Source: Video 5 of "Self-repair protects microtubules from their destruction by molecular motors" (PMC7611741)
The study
The authors work in vitro with purified tubulin and motors, without cells, and ask whether moving kinesins or dyneins affect the microtubules they move on.

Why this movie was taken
It is a motility assay with two colours, so that shaft and cap can be followed separately. Short stabilised seeds are attached to a micropattern; a GDP-tubulin shaft is grown from each seed and its free end is closed with a stable GMPCPP-tubulin cap. Shaft and cap are not attached to the surface. Shaft: green. Seed and cap: magenta. The motor is Klp2 (fission yeast kinesin-14, minus-end-directed) at 1 nM with ATP; the legend heading says dynein, but its text says Klp2. No free tubulin is mentioned for this movie. Two panels show separate examples, each with a printed label and clock. TIRF microscopy, one image every 3 s; the left clock stops at 117 s, the right at 225 s. Scale bar 10 µm.

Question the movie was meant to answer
What happens over time to the shaft and to the cap of each microtubule in the presence of the motor?

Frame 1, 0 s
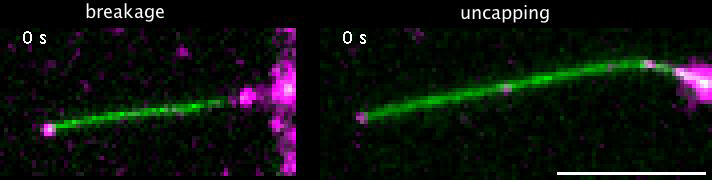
Each microtubule here is a GDP-tubulin shaft held in a metastable state. GDP-tubulin protofilaments tend to curl outward and peel from an exposed end, but the shaft is closed on one side by the seed on the micropattern and on the other by a GMPCPP cap, whose lattice resists disassembly. No free tubulin is mentioned, so a lost cap or a cut through the shaft probably could not be repaired, and the exposed GDP end should shrink within seconds to minutes. No separate signal is described for Klp2, the motor named in the legend text. It should step toward minus ends, probably toward the seed if the capped free end is the plus end. The experiment asks whether that stepping loosens tubulin from the lattice, and separate labels on shaft and cap can distinguish a break within the shaft from a failure at the tip.

At 0 s both microtubules are intact at their tips: a shaft of roughly 12 µm in the example labelled breakage and 20 µm in the one labelled uncapping, each ending in a compact cap. The shorter shaft dims near its seed, perhaps because it lifts out of the TIRF field. The longer one carries a faint mid-shaft spot in the seed/cap channel, which could be a bound motor or a bit of GMPCPP-tubulin; one frame cannot tell. Nothing yet shows motor-induced damage.

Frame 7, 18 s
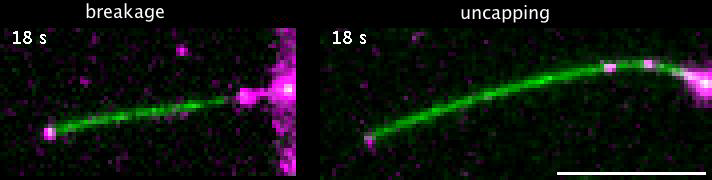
In the longer microtubule, something is being transported processively along the GDP shaft toward the seed. The mid-shaft spot advances about 7 µm in 18 s, roughly 0.4 µm/s, in steady steps without reversal, which argues against diffusion and against tubulin fixed in the lattice. It is probably the motor itself, seen in the seed/cap channel, or a tubulin fragment carried by motors. The direction fits a minus-end-directed motor with the seed at the minus-end side, but cannot tell Klp2 from dynein. By 18 s the spot overlaps a fainter stationary one near the seed, next to a persistent bright spot; it may be pausing there or only passing.

Motor passage has not visibly damaged the lattice. Both shafts keep their length and caps. The longer one's capped end swings, as expected for an unanchored filament bending thermally. Any tubulin loss is below this resolution.

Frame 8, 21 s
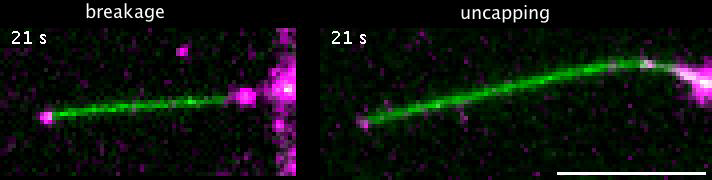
The moving spot on the longer microtubule has ended its run or left the lattice, and both microtubules stay whole. At 18 s it lay about 2.5 µm from the persistent spot near the seed. By 21 s only a weak trace remains there, while the persistent spot is still present. At its earlier 0.4 µm/s the spot should have covered only about 1.2 µm, and no clear spot sits at that distance. Detachment is therefore the simplest reading, though bleaching or a faster final run into the persistent spot could look the same. The long pause my last note allowed for is now unlikely.

Each capped end swings sideways by about 1 µm, while shaft length and cap are unchanged. That fits a flexible polymer anchored only at its seed, bending thermally, and does not indicate damage. No gap appears in either shaft, so the GDP lattice is still protected at both ends.

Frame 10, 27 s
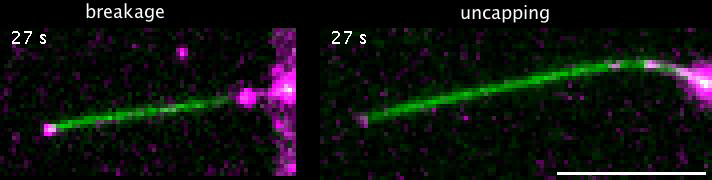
Both GDP shafts remain continuous and capped, so the lattice shows no loss of protection after nearly half a minute with the motor. In the shorter microtubule the capped end swings sideways by about another 0.8 µm while the cap stays joined to the shaft and their distance from the seed hardly changes. The filament is pivoting and bending thermally, not shortening. The longer microtubule's tip barely moves.

A spot in the seed/cap channel, about 2.4 µm from the persistent one near the longer microtubule's seed, is clear again at 27 s without having advanced. It sits where a weak stationary patch already lay before the moving particle arrived, and is well below the combined brightness of the two at 18 s. The patch has therefore probably been there all along, and the particle left the lattice on reaching it. Whether the patch is a stuck motor or a bit of GMPCPP-tubulin cannot be told. Individual tubulin dimers could be leaving the lattice unseen, but no break has opened.

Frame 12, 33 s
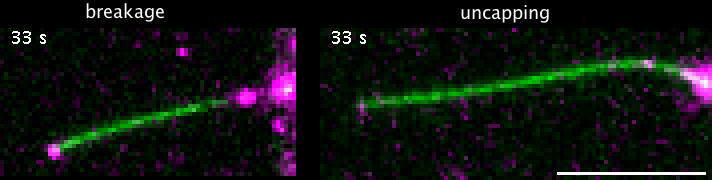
Both GDP shafts keep bending as flexible, seed-anchored polymers, with no sign that the motor has opened the lattice. In the shorter microtubule the cap swings about 1.5 µm sideways in 6 s, mostly in the last 3 s, yet stays about 13.4 µm from the bright seed-side spot. The shaft is pivoting and curving gently, with no sharp kink or gap that would suggest local softening. Thermal bending is probably enough to explain this, though fluid flow could contribute.

In the longer microtubule the tip stays nearly still, then swings about 0.9 µm. Its cap looks fainter and smeared at 33 s, but signal remains at the tip and the shaft has not shortened, so motion or tilting out of the TIRF field is likelier than cap loss. The spot about 2.4 µm from the persistent one fades again without advancing, which favours a weak stationary patch over a stalled motor, but does not prove it.

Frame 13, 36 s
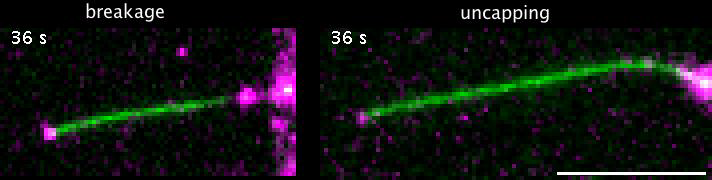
Both GDP shafts remain closed by their caps and keep fluctuating about their seed anchors, so the lattice still shows no effect of the motor. In the shorter microtubule the cap swings about 1.2 µm sideways in 3 s but stays about 13.4 µm from the bright seed-side spot. The shaft follows it as one gently curved, unbroken filament, so the cap is still joined to it and the polymer has not shortened. The dim stretch near its seed has not grown and the free part has not drifted off, so that dimness is probably not a break.

The longer microtubule's tip swings about 0.9 µm, and its cap label is compact again at the end of the shaft. This supports the earlier reading that the smear at 33 s was motion or tilt, not a cap coming off. Dimers could still be leaving the lattice below this resolution, but neither shaft has an exposed end from which to depolymerise.

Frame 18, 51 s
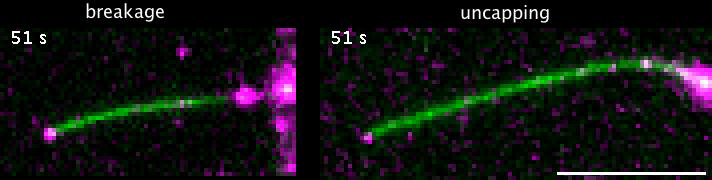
In the shorter microtubule, a particle is now probably moving along the GDP shaft toward the seed. A seed/cap-channel spot stands out at mid-shaft at 48 s and lies about 0.6 µm nearer the seed at 51 s, roughly 9 µm from the cap. A fainter signal at 45 s fits the same track, giving about 0.2 µm/s, slower than the earlier run on the longer microtubule. Seedward movement again fits a minus-end-directed motor, or tubulin carried by one. Two or three positions cannot exclude diffusion, or separate particles binding in turn.

The shaft stays continuous beneath the spot and its cap barely moves, so any passage has not cut the lattice. In the longer microtubule the capped end rises slightly, then swings back nearly 2 µm from 45 to 51 s without shortening, continuing its thermal bending. Its faint shaft spots flicker too much to track. Both GDP shafts remain protected, though smaller tubulin losses could go unseen.

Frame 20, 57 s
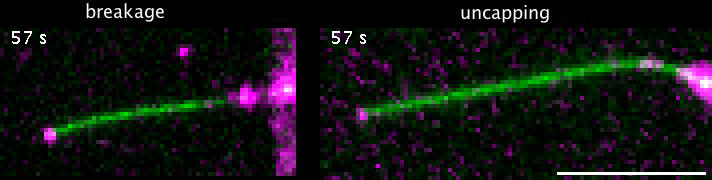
On the shorter microtubule, a particle keeps travelling along the GDP shaft toward the seed, which strengthens the case for motor-driven transport. Its seed/cap-channel spot advances about 0.7 µm by 54 s and 0.9 µm more by 57 s, roughly 0.27 µm/s. With the earlier positions this makes a one-way track, so diffusion or separate particles binding in turn are now less likely. At 57 s the spot is weaker, about 2.6 µm from the bright seed-side spot. The particle could be Klp2 itself or tubulin carried by it; the signal cannot tell which. The stretch just crossed stays continuous and the cap stays attached, so no break follows its passage, although loss of a few dimers would be invisible.

The longer microtubule's capped end swings back about 1.6 µm over the interval. Its distance from the persistent spot near the seed stays close to 19.4 µm, so the shaft is bending thermally without shortening, still protected by its cap.

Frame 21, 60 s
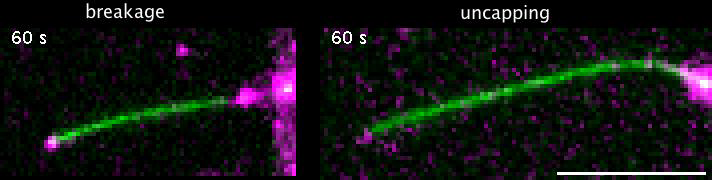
Both GDP shafts remain whole and at full length, so no unprotected end has yet started to depolymerise. The longer microtubule's capped end swings about 1.5 µm sideways in 3 s, and the shaft curves smoothly to follow it, as expected for a thermally bending polymer held only at its seed. Its cap label is fainter and spread out, but still touches the shaft tip. Because a similar smear at 33 s recovered, motion or tilt out of the TIRF field is again likelier than GMPCPP-tubulin being lost.

The persistent spot near that microtubule's seed dims without disappearing. It dimmed about as much at 36 and 45 s and recovered each time in place, so this is probably flicker of something fixed at that site rather than a bound particle detaching.

On the shorter microtubule, a weak trace just seedward of the particle's last position would fit its continued run, but is too faint to confirm it. The shaft behind it shows no gap, and its cap shifts only about 0.5 µm.

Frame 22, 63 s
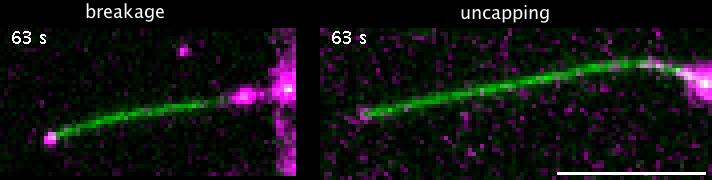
Both GDP shafts are still closed by their caps, so neither has an exposed end to depolymerise from. The longer microtubule's free end swings back about 1.3 µm in 3 s as the shaft straightens, with its tip-to-seed distance nearly unchanged. This is again thermal bending about the seed anchor. Cap label remains at the tip, weak but overlapping the end of the shaft, so the spread signal at 60 s was probably motion or tilt, not the cap coming off. The persistent spot near this seed brightens again in its old place, as expected if it only flickers.

On the shorter microtubule, the seed-side spot extends slightly toward the shaft, about where the travelling particle should be at its earlier speed, though the two cannot be resolved. The adjoining shaft dims over roughly 1 µm more than at 60 s. This could be lift out of the TIRF field or early lattice loss, but the cap moves only about 0.3 µm and no free fragment separates, so I do not call it a break.

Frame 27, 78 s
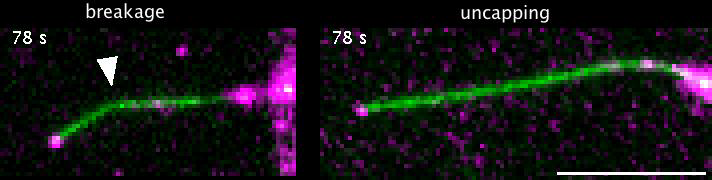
The shorter microtubule's GDP shaft now bends sharply at one place, the first sign that its lattice may be locally weakened. Until 75 s it curved gently; by 78 s it turns by roughly 30° over about 1 µm, some 4.6 µm from the cap, while the cap moves only about 0.3 µm. A uniform polymer bending thermally should spread that curvature, so missing tubulin or a partial crack probably makes a hinge here. The arrowhead marks this site, but shaft signal runs through it, so it is not yet severed. A strong transient bend is still possible.

A new seed/cap-channel particle moves seedward at about 0.3 µm/s from 75 to 78 s. It first stands out already about 2 µm seedward of the bend, so the movie does not show it crossing that site. The dimming near the seed reversed by 69 s, making lattice loss there unlikely.

The longer microtubule keeps its length, and its cap label is compact again.

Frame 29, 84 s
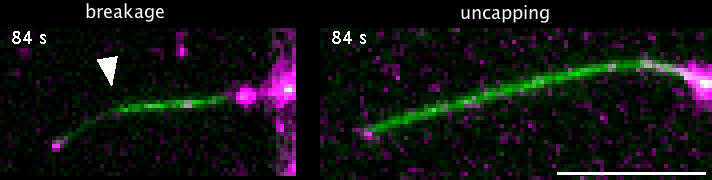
The shorter microtubule's lattice is probably coming apart beyond the hinge, although its GDP shaft is not yet clearly severed. The bend persists and sharpens, which weakens the idea of a brief thermal fluctuation. The segment between hinge and cap dims slightly by 81 s and then to under half of its 78 s brightness by 84 s, starting close to the marked site. A faint thread still joins the cap, which shifts only about 0.2 µm and also dims. A segment swinging up about the hinge out of the TIRF field should be faintest at the cap, its far end, yet here it is as dim near the hinge as along most of its length and brightest next to the cap. Loss of protofilaments spreading from the hinge therefore fits at least as well as lifting, but an upward arch would look similar.

The seedward particle covers another 0.8 and then 1.1 µm, again about 0.3 µm/s, confirming directed transport along shaft that stays intact behind it.

The longer microtubule's tip swings about 1.7 µm at unchanged length; its cap label is weaker but still at the tip, so depolymerisation has not begun.

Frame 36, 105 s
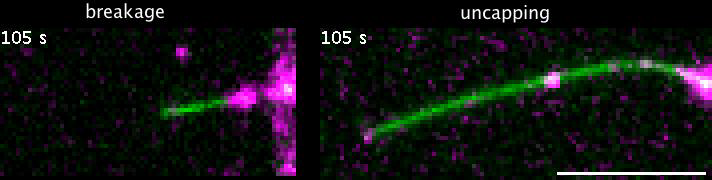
The shorter microtubule's GDP shaft has failed at the hinge, and its exposed lattice is now shrinking. By 87 s the segment beyond the bend drops from view, but it has probably not left: its cap is back at 90, 93, 96 and 99 s, each time about 5 µm from the stump, close to its distance from the hinge before. At 93 and 99 s traces of shaft label run back from it toward the stump. It has swung round to hang steeply from the break. A 5 µm fragment free in solution would be expected to drift away within seconds, so a few remaining protofilaments probably act as a tether. The segment stays far dimmer than its cap, which fits a thinned lattice or one arching out of the TIRF field.

The stump changes little from 90 to 102 s, while the segment hangs on. The cap reaches the border of the recorded area by 96–99 s and is scarcely detectable at 102 s; the stump then loses about 2.2 µm in 3 s, roughly 0.7 µm/s, as expected for end-on loss from unprotected GDP-tubulin. The loss of the tether may have released it, though the cap's exit from view hides the exact moment. About 6 µm now remains out to the bright seed-side spot. The earlier particle had already merged with that spot, well away from the break.

On the longer microtubule, a bright particle appears abruptly at mid-shaft at 93 s and runs seedward at about 0.35 µm/s, as expected for a motor landing from solution. The shaft behind it stays continuous, with weak cap label still at its tip.

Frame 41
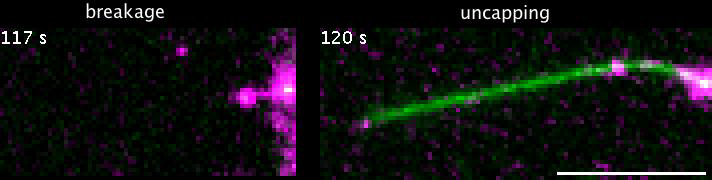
The shorter microtubule's broken GDP shaft depolymerises completely, with nothing in the frames to suggest rescue. Its exposed end retreats from about 6 µm to 4 and then about 2 µm from the seed-side spot by 111 s, and no shaft is left at 114 s. That is roughly 0.6 µm/s, so successive shortening now favours end-on loss over a second break. The stump also dims as it shrinks, perhaps through tilt or protofilament loss along its length. The seed-side spot survives, probably because loss stops at the stable seed lattice.

The severed segment and its cap do not return to view while the stump vanishes. The spot that remains off the shaft has kept its place since the start of the recording, so it is material stuck to the surface and not the cap. Where the cap ends up is not shown.

On the longer microtubule, the particle covers about 4.4 µm seedward in steady steps, 0.3 µm/s, fitting one motor-driven run. The shaft behind it is continuous, its length stays near 19.4 µm and weak cap label remains. One breakage without a motor-free control cannot by itself prove the motor caused it.

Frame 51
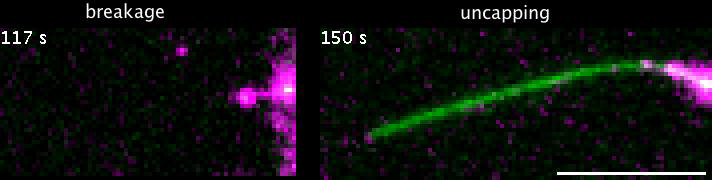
On the longer microtubule, the particle completes its seedward run and does not visibly come off. It advances about 1.5 µm by 126 s, then more slowly, roughly 0.15 µm/s, to 135 s. By 141 s it has probably merged with the seed-side signal, which reaches farther along the filament and stays so to 150 s. Perhaps the motor slows on the seed's different lattice, or where other particles crowd it. The stationary spot reappears in its old place after the particle passes, supporting a fixed patch.

Behind the particle the GDP shaft stays continuous, without a hinge like the one that preceded the other break. The tip swings up to about 1.5 µm while length stays near 19.3 µm, so no depolymerisation has begun. Cap label is undetectable at 141 s but returns weakly at 144 and 150 s. Bleaching, tilt or gradual cap erosion could explain its weakness. The other recording has ended and adds nothing new.

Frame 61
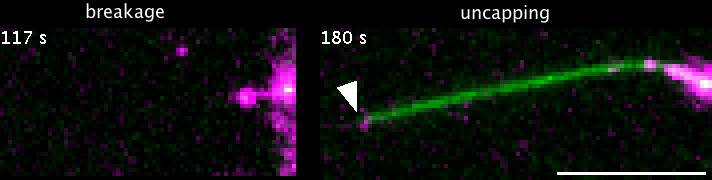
The longer microtubule is still capped, so its GDP shaft has no exposed end from which to depolymerise. Cap label is clear at the tip at 156 s, weaker at 165 and 171 s, compact again at 174 s and slightly spread at 180 s. This recovery shows that the missing label at 141 s was not cap loss, though slow GMPCPP-tubulin erosion could hide within the flicker. The arrowhead appears at the tip at 174 s, but uncapping is not yet visible. The tip swings about 1.6 µm by 156 s and back by 159 s, while length stays near 19.4 µm.

Near the seed, another particle probably moves seedward. It is faint at 159 s and bright at 165 s, then advances roughly 2 µm by 171 s and another 0.8 µm by 174 s, about 0.3 µm/s as in earlier runs. By 180 s it overlaps the stationary spot, so its arrival is uncertain. The shaft it crosses stays continuous, without a hinge.

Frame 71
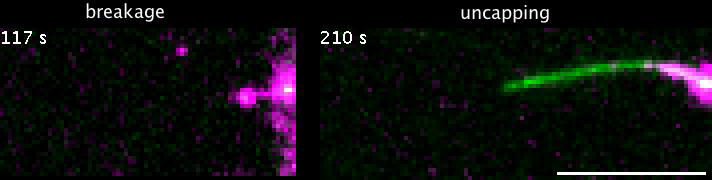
The longer microtubule has lost its protective cap, and its GDP shaft is now depolymerising from the exposed end. Cap label still marks the tip at 180 s but is gone at 183 s and does not return. Because the shaft then shortens, this absence is real uncapping, unlike the recoverable dimming at 141 s. No labelled cap fragment is seen leaving, so it may have come off whole between frames or eroded to its last dimers.

Shrinkage begins slowly, from about 19.5 µm at 183 s to 18 µm by 201 s (under 0.1 µm/s), then accelerates: about 1 µm goes by 204 s, nearly 3 µm more by 207 s and almost 4 µm by 210 s, reaching roughly 1 to 1.3 µm/s. Residual GMPCPP-tubulin, too sparse to see, perhaps held the end until bare GDP lattice was exposed. The shaft shortens in every one of these steps, with no hinge or severed piece, so end-on loss is likelier than a break.

Motor-driven erosion of the cap is possible, but spontaneous cap loss cannot be excluded here.

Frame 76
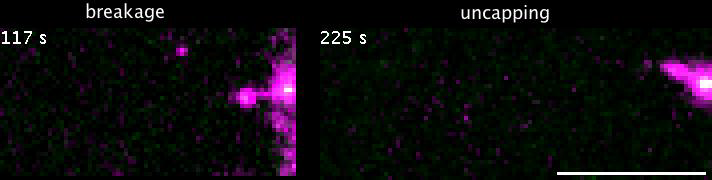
The longer microtubule's uncapped GDP shaft depolymerises completely, back to the seed. Its exposed end retreats about 2.8 µm by 213 s, then 2.2 to 2.4 µm in each 3 s step to 222 s, or 0.7 to 0.9 µm/s, and no shaft signal remains at 225 s. This near-steady retreat fits end-on loss, with no sign of a second break. The seed survives, as expected for stabilised lattice.

The two stationary spots near the seed do not visibly delay the end. The outer one disappears as the end passes it by 222 s, so it was attached to this shaft, but it was no stable island able to stop shrinkage. At 225 s only a weak trace remains near the inner one's place, perhaps residue or noise.

Both microtubules thus end as bare seeds, one after a mid-shaft failure and the other after cap loss, with no rescue. Both occurred with motor present, but without a motor-free control these two examples cannot prove that the motor caused either.

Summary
A GDP-tubulin shaft has a metastable lattice that persists while a stable seed and a GMPCPP cap close its ends. Here, with motor present, this protection eventually failed by a different route in each microtubule. Both shafts at first stayed whole and bent thermally about their seeds, while particles in the seed/cap channel ran seedward at roughly 0.2–0.4 µm/s, as expected for a minus-end-directed motor or its cargo.

In the shorter microtubule, a sharp bend appeared at 78 s, probably a local lattice weakness. The segment beyond it dimmed strongly by 84 s and was out of view at 87 s, but its cap reappeared from 90 to 99 s, always about 5 µm from the stump, so it probably still hung by a few protofilaments. The stump barely changed until 102 s, then shrank at about 0.6–0.7 µm/s and was gone by 114 s.

The longer microtubule lost its cap label between 180 and 183 s. It shortened slowly until 201 s, then at roughly 0.7–1.3 µm/s, leaving only the seed by 225 s. No rescue was seen, and free tubulin was probably absent.

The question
With motor present, a capped GDP shaft can be lost by either of two routes. In the first, the shaft fails between its ends: it bends at 78 s, the far segment dims and hangs from the break with its cap until at least 99 s, and the seed-side stump depolymerises from 102 to 114 s. In the second, the cap disappears (180–183 s) and the shaft then depolymerises from its tip (183–225 s).

The movie answers clearly what happens to the shafts. It answers only partly for the caps: the severed cap leaves the recorded area still joined to, or close to, its segment, and cap loss in the longer microtubule could be detachment or erosion. With one example of each and no motor-free control, it cannot show that the motor caused either failure. Other evidence makes a motor contribution likely: a review reports that stepping Klp2 and dynein break GDP microtubules and that soluble tubulin prevents it (PMC10022682). With kinesin-1, gliding microtubules without free tubulin are all lost within 30 min, but 85% stay intact when the motors are held static (PMC13159159). In another movie of this study with 10 nM Klp2, shafts without free tubulin are lost within 8 min, while those with it last an hour. Capped shafts also lose tubulin spontaneously when none is free (PMC13159159), so the motor's share is not measured here.

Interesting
1. Particles carry seed/cap-channel signal seedward. They are probably labelled motors, because the brightest appeared abruptly at mid-shaft (75 and 93 s), as if landing from solution rather than coming from the cap; tubulin cargo is not excluded. Label Klp2 in a third colour and repeat with ATP removed.

2. A hinge preceded the first loss of the far segment from view by about 9 s, suggesting that protofilaments fail progressively. In another Klp2 movie of this study, several shafts also bend sharply before separating, whereas kinesin-1 buckling assays reported no kinked intermediate (PMC13159159). I am moderately confident; the particle tracked then first appeared already seedward of the hinge. Measure local curvature before many breaks, with and without motor, and look for lattice gaps by cryo-electron microscopy.

3. Both new ends hesitated for about 15–20 s before shrinking fast. At the break, the hesitation lasted about as long as the severed segment stayed near the stump, so a few unbroken protofilaments may have held the end together; after uncapping, residual GMPCPP-tubulin may have done so. This is tentative. Cut shafts by laser with and without motor and compare the delays.

